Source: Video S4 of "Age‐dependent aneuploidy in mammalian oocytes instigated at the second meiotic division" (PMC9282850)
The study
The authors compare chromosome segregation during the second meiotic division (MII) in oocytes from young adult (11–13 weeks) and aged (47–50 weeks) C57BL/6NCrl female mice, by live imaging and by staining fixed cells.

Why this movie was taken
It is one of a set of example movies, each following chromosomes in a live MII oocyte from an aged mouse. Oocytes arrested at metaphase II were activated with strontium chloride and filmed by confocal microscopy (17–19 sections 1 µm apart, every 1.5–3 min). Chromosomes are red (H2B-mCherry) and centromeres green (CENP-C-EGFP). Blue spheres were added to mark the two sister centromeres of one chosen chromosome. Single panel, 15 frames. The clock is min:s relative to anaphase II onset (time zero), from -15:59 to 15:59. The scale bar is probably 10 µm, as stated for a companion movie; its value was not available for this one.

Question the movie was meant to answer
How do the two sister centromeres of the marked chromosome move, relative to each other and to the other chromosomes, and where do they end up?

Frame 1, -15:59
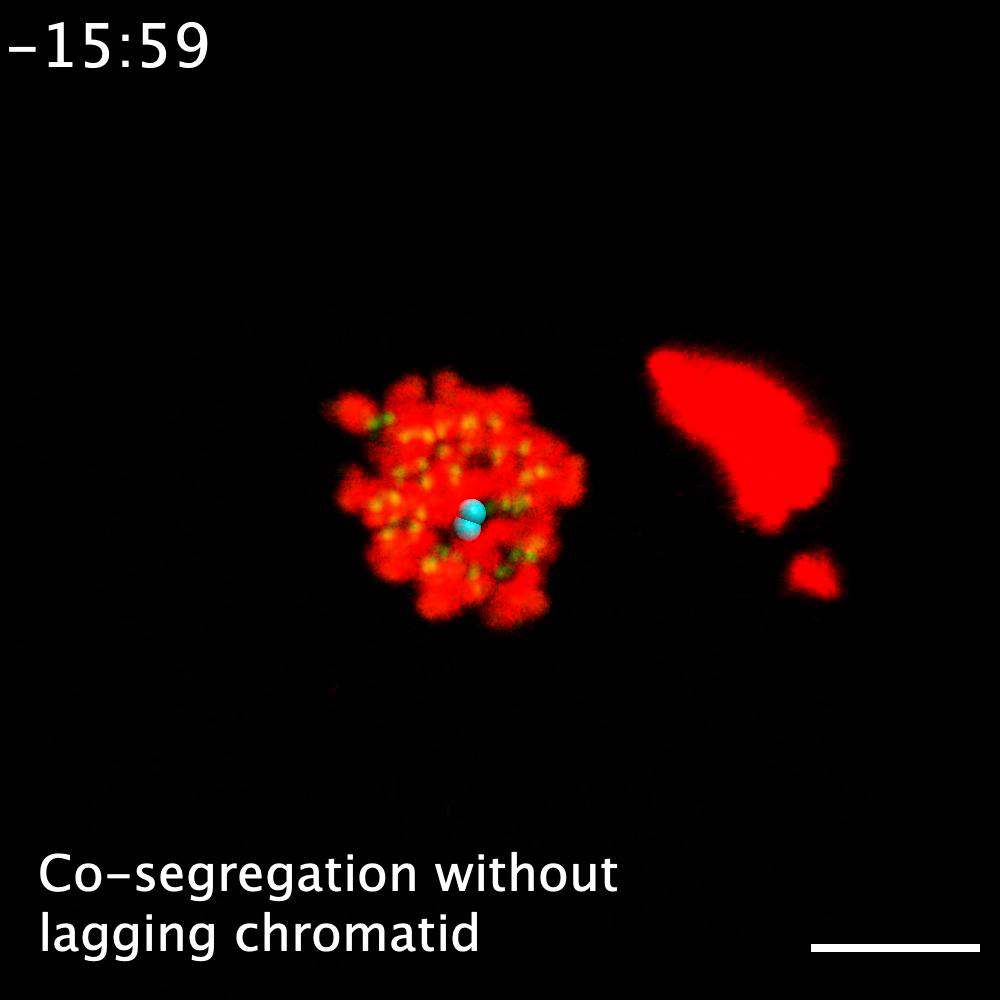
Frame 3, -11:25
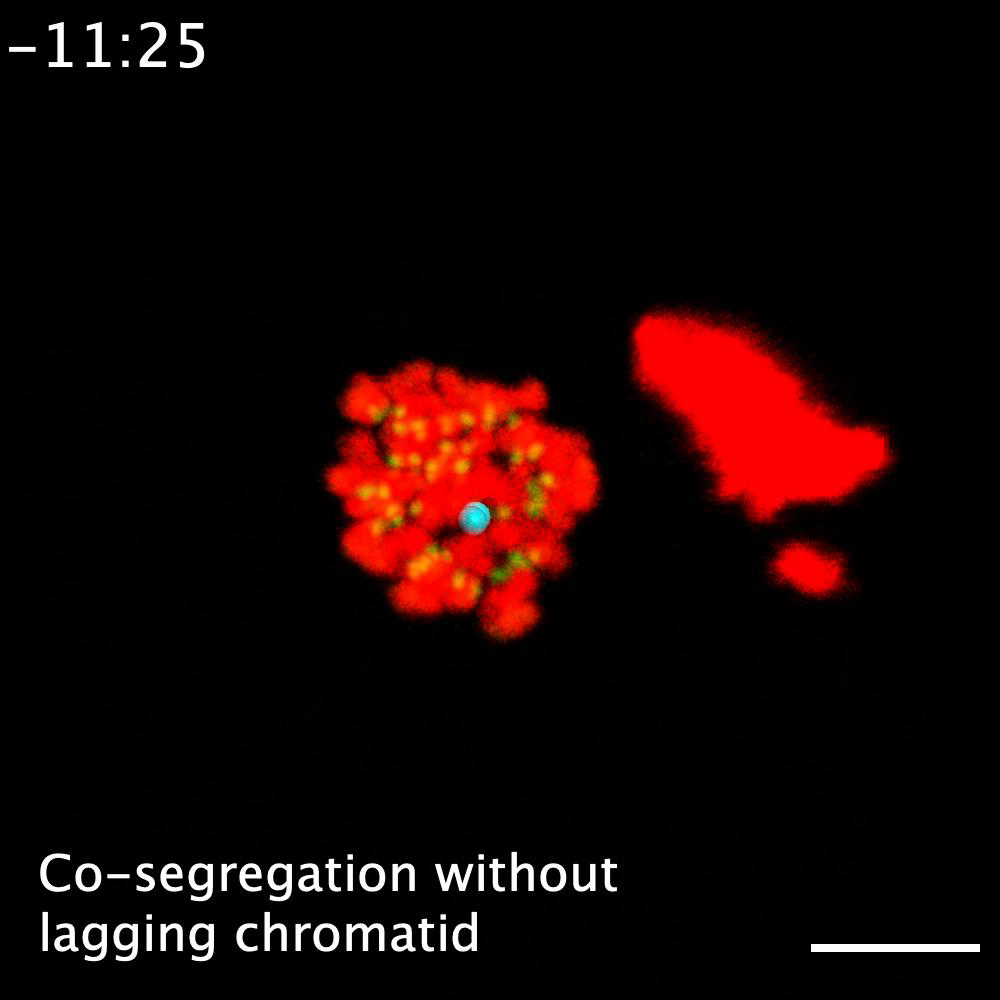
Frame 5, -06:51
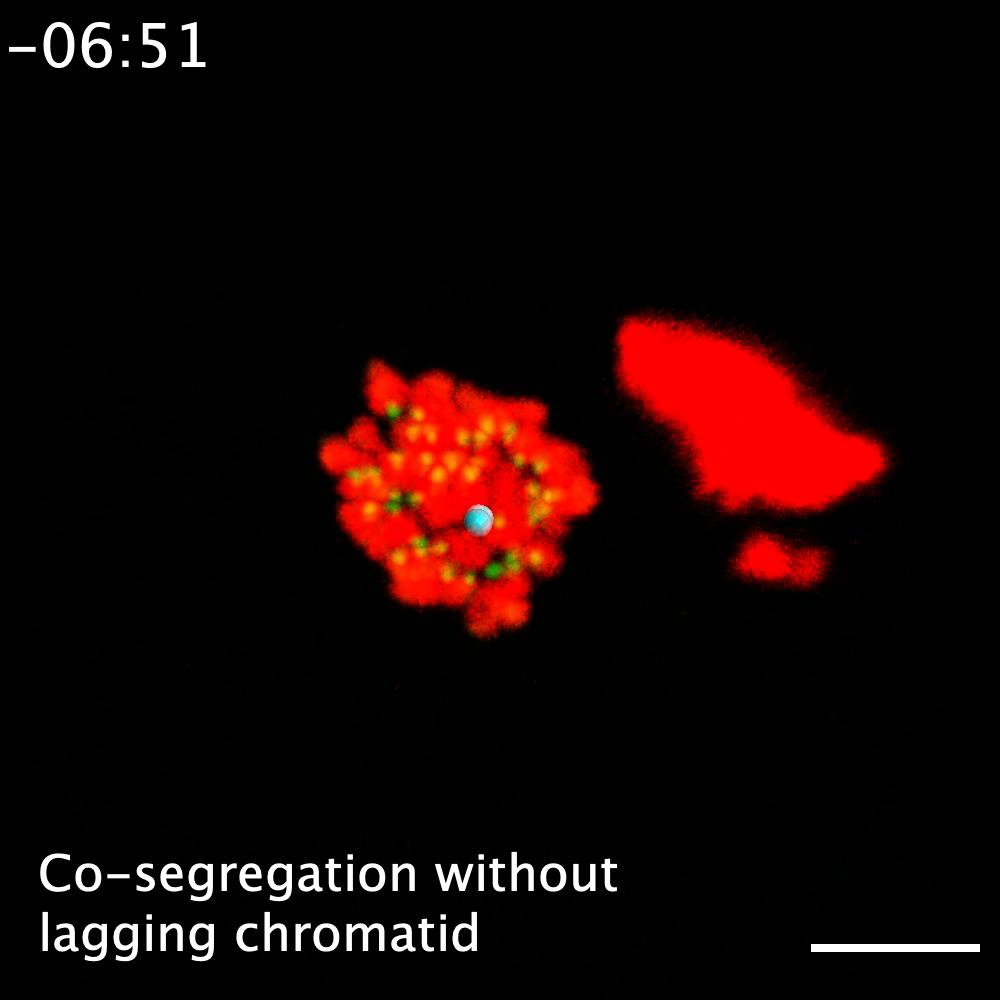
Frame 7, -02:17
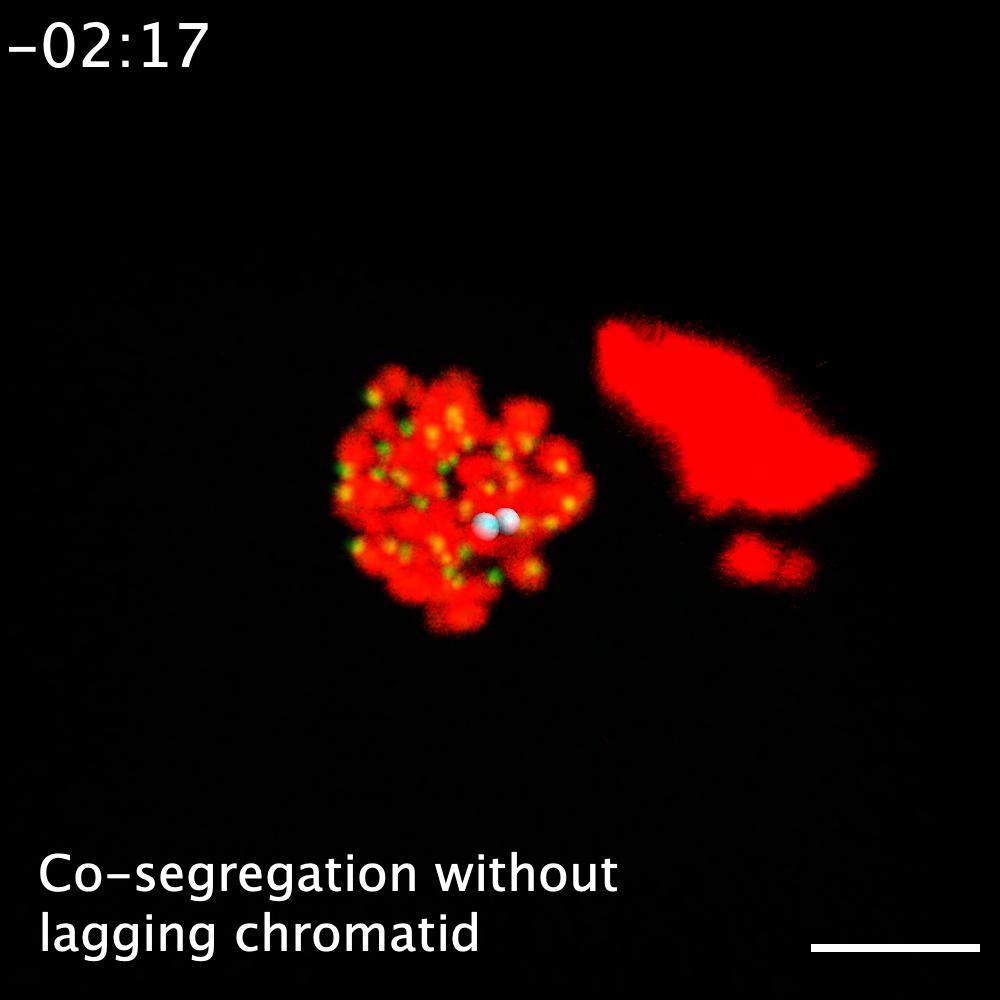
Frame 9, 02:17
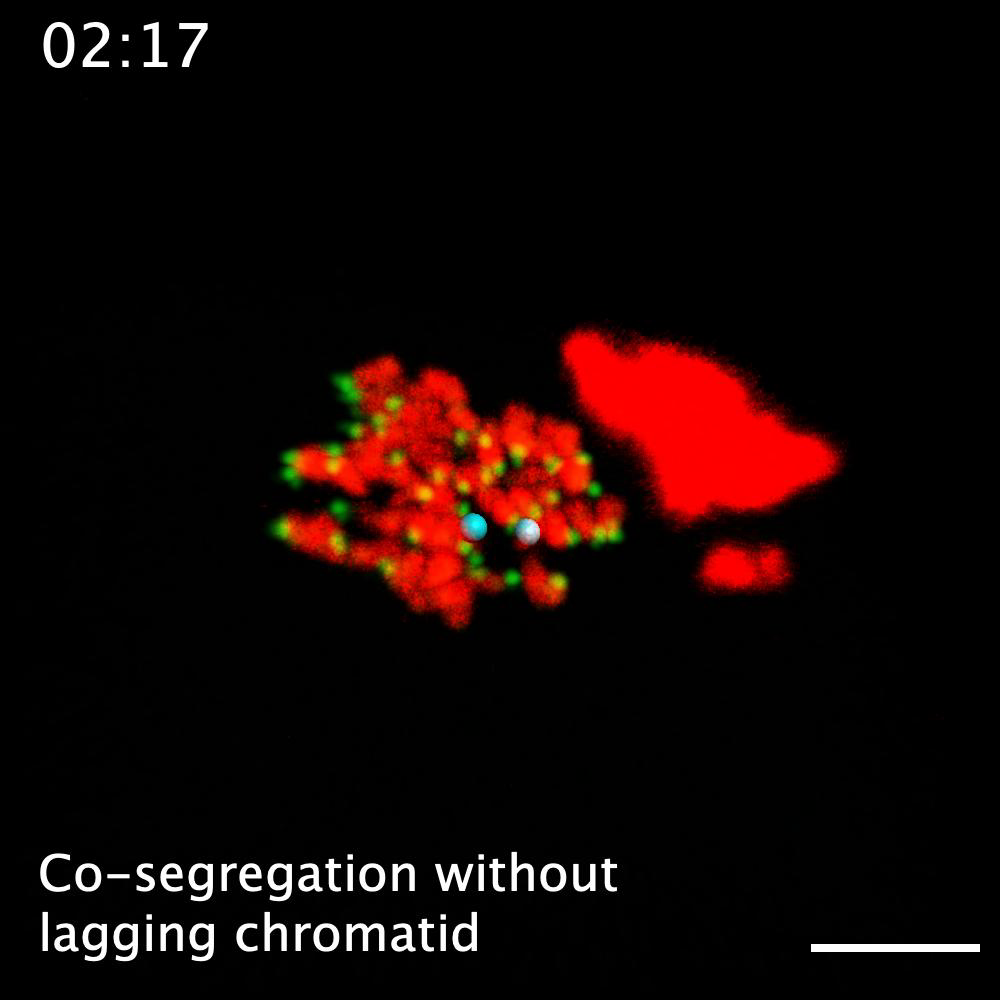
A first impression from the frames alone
Sisters stay paired until anaphase, part on time, yet go to the same pole. Seen: the marked centromeres touch or overlap through -02:17, are about 2.8 µm apart at 00:00 if the bar is 10 µm, and by 11:25 lie in one set with the other set fully apart. Known: cohesin weakens with maternal age, and early-separated chromatids can segregate at random. Inference: no early separation is visible in projection, so this error need not come from chromatids parting long before anaphase. Both kinetochores may have faced or been captured by one pole while still paired, or one may have been recaptured just after cohesion was lost. That would make pole choice and cohesin cleavage separable steps at MII.

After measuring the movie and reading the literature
Tightly paired sisters part on time, same pole
In one egg from an old mouse, the two copies of one chromosome stay unusually close until the cell divides, separate when the others do, and still end up on the same side; the source paper already names, plots and tabulates this.

What cannot be tested here comes first: the file is a flattened projection with no microtubules, so depth and attachment are not measurable, and only one marked pair is shown. My centromere counts do not prove the 19:21 split.

Within that limit the observation holds for 1 of 1 pair. The two sister centromeres stay almost on top of one another for six frames, on average one twentieth of the scale bar, whereas the pair in the normal control is held at nearly a third. At -02:17 they are already easing apart; at 00:00 the gap is 0.28 bar as the other centromeres separate. In 6 of 6 later frames both lie on the right-hand side, aligned within 2-8° of the division axis, and their gap stays about a third of the distance between sets; the normal pair reaches 0.89-1.23. The rear sister is near the back of its set, at 09:08 almost the last, yet not isolated like the laggards of Video S3.

Early parting of chromatids is therefore unlikely, and the paper supplies the missing dimension: for both chromosomes of this class the 3D distance is short and flat to onset (0.54 and 0.55 µm, against 1.6 µm for normal ones) with strong tilt. Tight pairing recurs in 2 of 2 other co-segregation movies. It does not predict the outcome: the pair in Video S2 also narrows, to 0.11-0.15 bar, and segregates correctly, and the paper finds no difference between the two groups.

The cause is inferred. Short distance and tilt suggest an aberrant attachment made under intact cohesion. The authors found 2.5 merotelic chromosomes per aged oocyte and argue that ageing hinders their resolution at anaphase. Parting along the axis resembles the laggard pair in S3 more than the pole-side pair in S5 (24-49°), which mildly favours unbalanced merotelic pull. The reader's alternative, both kinetochores facing one pole, remains open: both sisters are on one side from the first usable frame. Rapid recapture within 2.3 min is less likely but not excluded.

That pole choice and cohesin cleavage are separable is implicit in any attachment-error account and is not tested by one movie. The outcome is a named class in Fig 1d, with distances plotted in Fig S3C and tabulated in Table S1. The 2019 study had shown short distance and tilt in young laggard-producing chromosomes.

A caution for anyone measuring: in Videos S1 and S5 a 10 µm bar conflicts about two-fold with the paper's distances. For S4 this is undecided, so 2.8 µm at onset could be 1.4 µm; ratios are unaffected. The finding is real, expected and already reported.

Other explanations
1. Syntelic, both kinetochores facing one pole while paired (about 0.3). For: very small distance, strong tilt, no laggard, both sisters on one side from the first usable frame, steady gap ratio. Against: syntelic pairs in young oocytes lay near the poles at prometaphase II, whereas this pair is in the plate; syntelic is not a reported category at metaphase II in either paper; parting here is along the axis, but unequal fibre lengths could also give that.
2. Recapture by the same pole just after cohesion loss (about 0.12). For: 2.3 min sampling could hide a fast switch. Against: no excursion to the left side in 6 of 6 frames.
3. Chromatids apart well before anaphase, then random segregation (below 0.03). Against: gap at most 0.086 bar in 6 of 6 early frames; the paper's 3D traces for both such chromosomes are short and flat. The refutation test using depth is met by the paper's data, not by this file.
4. Mistracked or non-sister signals (about 0.04). For: crowded projection and opaque markers; my spot counts do not establish 19:21. Against: authors' 3D tracking and recorded chromatid gain.

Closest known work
- PMC9282850 (source; opened): nearest. Same movie, same measurements, same class. Left as new: only the wording 'pole choice versus cohesin cleavage', and my descriptive note that this one pair parts within 2-8° of the division axis with a steady gap ratio.
- PMC6680117 (Kouznetsova 2019; opened in passages): young MII oocytes, same tracking; laggard-producing chromosomes have short distance and tilt before anaphase; 1 of 13 goes to non-disjunction. Differs: young mice, laggards only.
- PMC5454377 (Nabti 2017; opened in passages): aged MII oocytes with wider sister kinetochores and premature separation in spreads; the contrasting cohesion-loss route. Differs: fixed cells, other strain.
- PMC11442388 (Aurora B/C at MII; opened by search terms): no matching passage.
- PMC8629431 (REC8 and co-orientation): abstract only; different question, no ageing.

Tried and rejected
- First measuring script merged text and scale bar with markers (main, S2 and S3 values invalid; S5 used). Redone; its late S1/S2 single-marker values were discarded.
- µm scale of S4 from spot size (sigma 7.9 px against 4.9-6.6 px) and plate extent: inconclusive.
- Proof of 19:21 by counting: failed.
- 'Leading and rear' description: narrowed. The forward sister is only in the front half, and the rear one nearly last at 09:08.
- Axis-parting as proof against syntelic attachment: withdrawn as proof. The companion comparison agrees (S5 24-49°) but is one pair.
- Tight pairing as a predictor of co-segregation: rejected. S2 narrows too and segregates correctly; the paper finds no difference.
- A check frames S1-21, S2-18, S3-24 and S3-32 gave a wrong axis (clusters not split, or a set out of field) and were not used. At main frame 14 the cluster labels are flipped; only absolute values are used.

